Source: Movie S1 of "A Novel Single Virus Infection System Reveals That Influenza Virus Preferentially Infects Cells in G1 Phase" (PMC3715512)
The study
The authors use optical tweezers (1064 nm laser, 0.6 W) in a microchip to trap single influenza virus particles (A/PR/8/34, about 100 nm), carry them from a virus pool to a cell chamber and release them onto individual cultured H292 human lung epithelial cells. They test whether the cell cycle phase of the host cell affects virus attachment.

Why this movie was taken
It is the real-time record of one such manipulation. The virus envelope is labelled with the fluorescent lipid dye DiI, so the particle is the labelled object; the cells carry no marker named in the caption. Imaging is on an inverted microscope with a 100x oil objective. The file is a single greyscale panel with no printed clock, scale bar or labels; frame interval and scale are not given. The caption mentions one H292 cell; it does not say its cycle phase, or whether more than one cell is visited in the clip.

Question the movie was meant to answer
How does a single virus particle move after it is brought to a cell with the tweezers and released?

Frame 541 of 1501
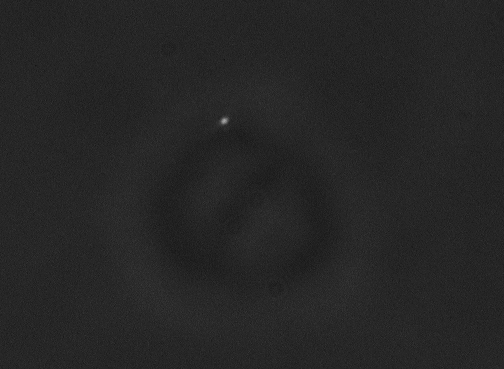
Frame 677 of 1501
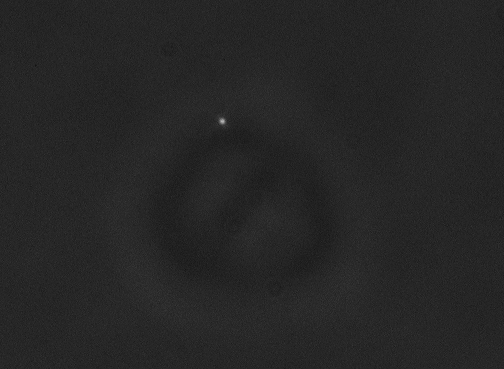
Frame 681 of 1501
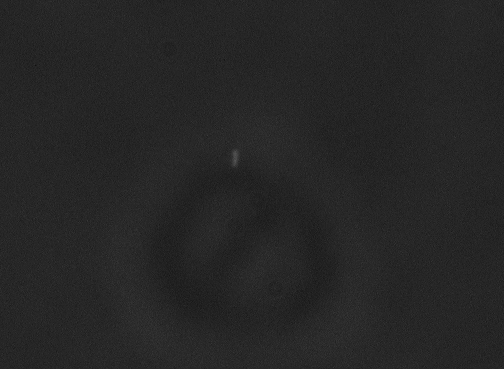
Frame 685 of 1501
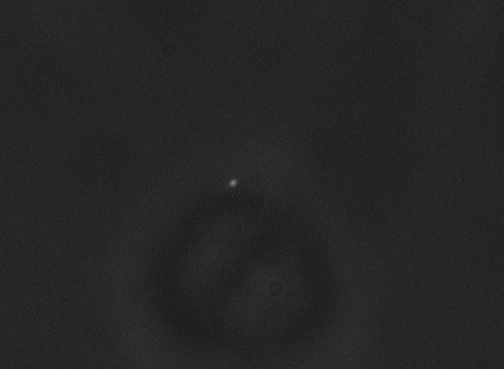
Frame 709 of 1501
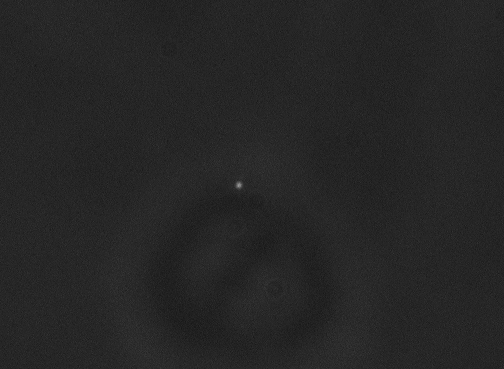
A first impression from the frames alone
One virus, two outcomes: not captured at a rounded cell, apparently captured at a spread-cell layer. Seen: beside the rounded cell the DiI-labelled virus keeps free-like steps and is later pulled away smoothly. After the second release, near the layer, it wanders, fades, then reappears compact and almost still, away from the trapping point. Known: influenza attachment needs many weak haemagglutinin-sialic acid bonds. Inference: if this is the same particle, virus quality is partly controlled for and the host surface or the approach distance becomes the likelier variable. It is a single sequence, and the virus may never have touched the rounded cell, so it does not show a cell-cycle effect.

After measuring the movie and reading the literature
One virus: roams at round cell, sticks later
In one filmed sequence a labelled flu virus kept moving freely beside a rounded cell, was probably the same one caught again by the laser, and then stopped on or near a flat cell layer; this is the result the paper made the movie to show, and the film does not prove that the virus ever touched the rounded cell.

What cannot be tested comes first. The film has no phase marker, no measure of contact, no bare-glass or sialidase control, and a single fixed order of one rounded cell and one layer. It can show what happened once, not why.

What happened is clear. In the trap the particle barely moves (0.2-0.7 px² per step). Beside the rounded cell it moves as it did before trapping (35.7 against 32.9 px², p=0.72) and pauses in 0 of 171 windows, although 42 of 261 frames lack a detected spot and a pause there would be missed. By frame 1213 it is back at the trap point and the cell is carried off. Released over the layer, it wanders, blurs, and from frame 1462 is sharp and still (0.4 px²), about 51 px from the trap and in step with the background. It is held by the specimen, in 14 decoded frames before the film ends.

Several measurements limit the reading. Steps near the layer are smaller than by the cell (22.5 px², p=0.036) but not clearly smaller than before trapping (p=0.12), and one stretch beside the cell is equally slow, so slowing peculiar to the layer is not established. Brightness rose after the first release and the spot was lost in three gaps, so identity is likely, not proven; level flux across the last gap favours one particle there.

Contact is the main problem. In the last stretch by the cell the virus is outside the outline in 13 of 13 frames, and before that in 25 of 41 even with a generous outline. Earlier counts depend on where the blurred edge is drawn, and the first 20 frames all lie over the cell at unknown height. Contact is neither shown nor excluded. The arrest could be on membrane or on the lysine-coated glass.

The sharp jumps by the cell are stage moves: cell and virus shift together.

The finding is not new. The authors describe the same particle, recaptured and then bound to a G1 cell, cite this movie, and draw both traces in Fig. 1E. Their support for cell phase is bulk counts, sialidase and blots, outside this film. Influenza sticking is also known to depend on receptor density on artificial surfaces.

A small criticism remains, resting on a match by eye between Fig. 1E and my track. The straight stroke is stage travel, and the end labelled 'recaptured' is 7 frames in which the particle moves freely (34 px², 9 px from the trap; trapped windows never exceed 5.8 px² and 1.1 px).

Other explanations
1. The authors' reading: G1 cells bind, S/G2/M cells do not, through sialic acid. For: bulk data (48 of 50 virus-bound cells lacked the S/G2/M signal; 7% bound untreated against 0.5% with sialidase; darker lectin lanes for G1). The 20 frames over the cell with no pause are compatible with it. Against, in this film: 1 particle, 1 order, no phase marker, contact not shown. About 25% as the main cause of this film's difference.
2. Sticking to lysine-coated glass or debris, not membrane. For: the coverslip was lysine coated; arrest is in a plane with sharp line and granule texture. Against: Fig. 1D shows a nearly continuous layer. About 25%; compatible with the best explanation.
3. Retrapping as the cause of the arrest. Against: 51 px from the trap, drifts with the background. Below 5%.
4. Particle swapped in a gap: about 15% after frame 421, higher at 376-418 because flux rose.
5. Particle changed by laser exposure or time between releases: not testable.

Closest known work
Nearest: PMC3715512 (opened), the source. Same sequence, same two outcomes, same traces; it differs only in attributing the contrast to cell phase. Nothing biological is left as new; what remains is a criticism of one figure panel.
PMC10214370 (passages opened): single influenza particles on receptor gradients; sticking and mobility depend on receptor density, with mobile and immobile populations. Same idea that receptor density sets arrest; differs in using artificial surfaces with flow.
PMC13320001 (passages opened): review; influenza-coated beads pressed on cells (Sieben 2012) and red cells (Mammen 1996) with controlled contact and force, unlike free release here.
PMC10385328 (abstract; my passage search, including 'cell cycle', found no match): force spectroscopy of single influenza viruses on live cells.
No independent test of cell-cycle-dependent influenza attachment turned up; this is a limited search.

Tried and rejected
Retrapping as the cause of the final arrest. A pause at the rounded cell: 0 of 171 windows, with the test finding trapped and arrested states. Co-movement with the cell as tethering: stage moves (that medium moves along is inference). Slowing specific to the layer: not upheld, since p=0.12 against bulk and the cell-side stretch 1135-1158 is as slow. 'Mostly outside the cell' for all frames after 481: withdrawn, since a 20 px larger outline changes most counts. An earlier appeal to gravity: dropped, not meaningful for a 100 nm particle. Physical diffusion coefficient and height above the cell: no scale, clock or z. Circle fits where the cell is cut off (690-708, 1135-1201): not used.

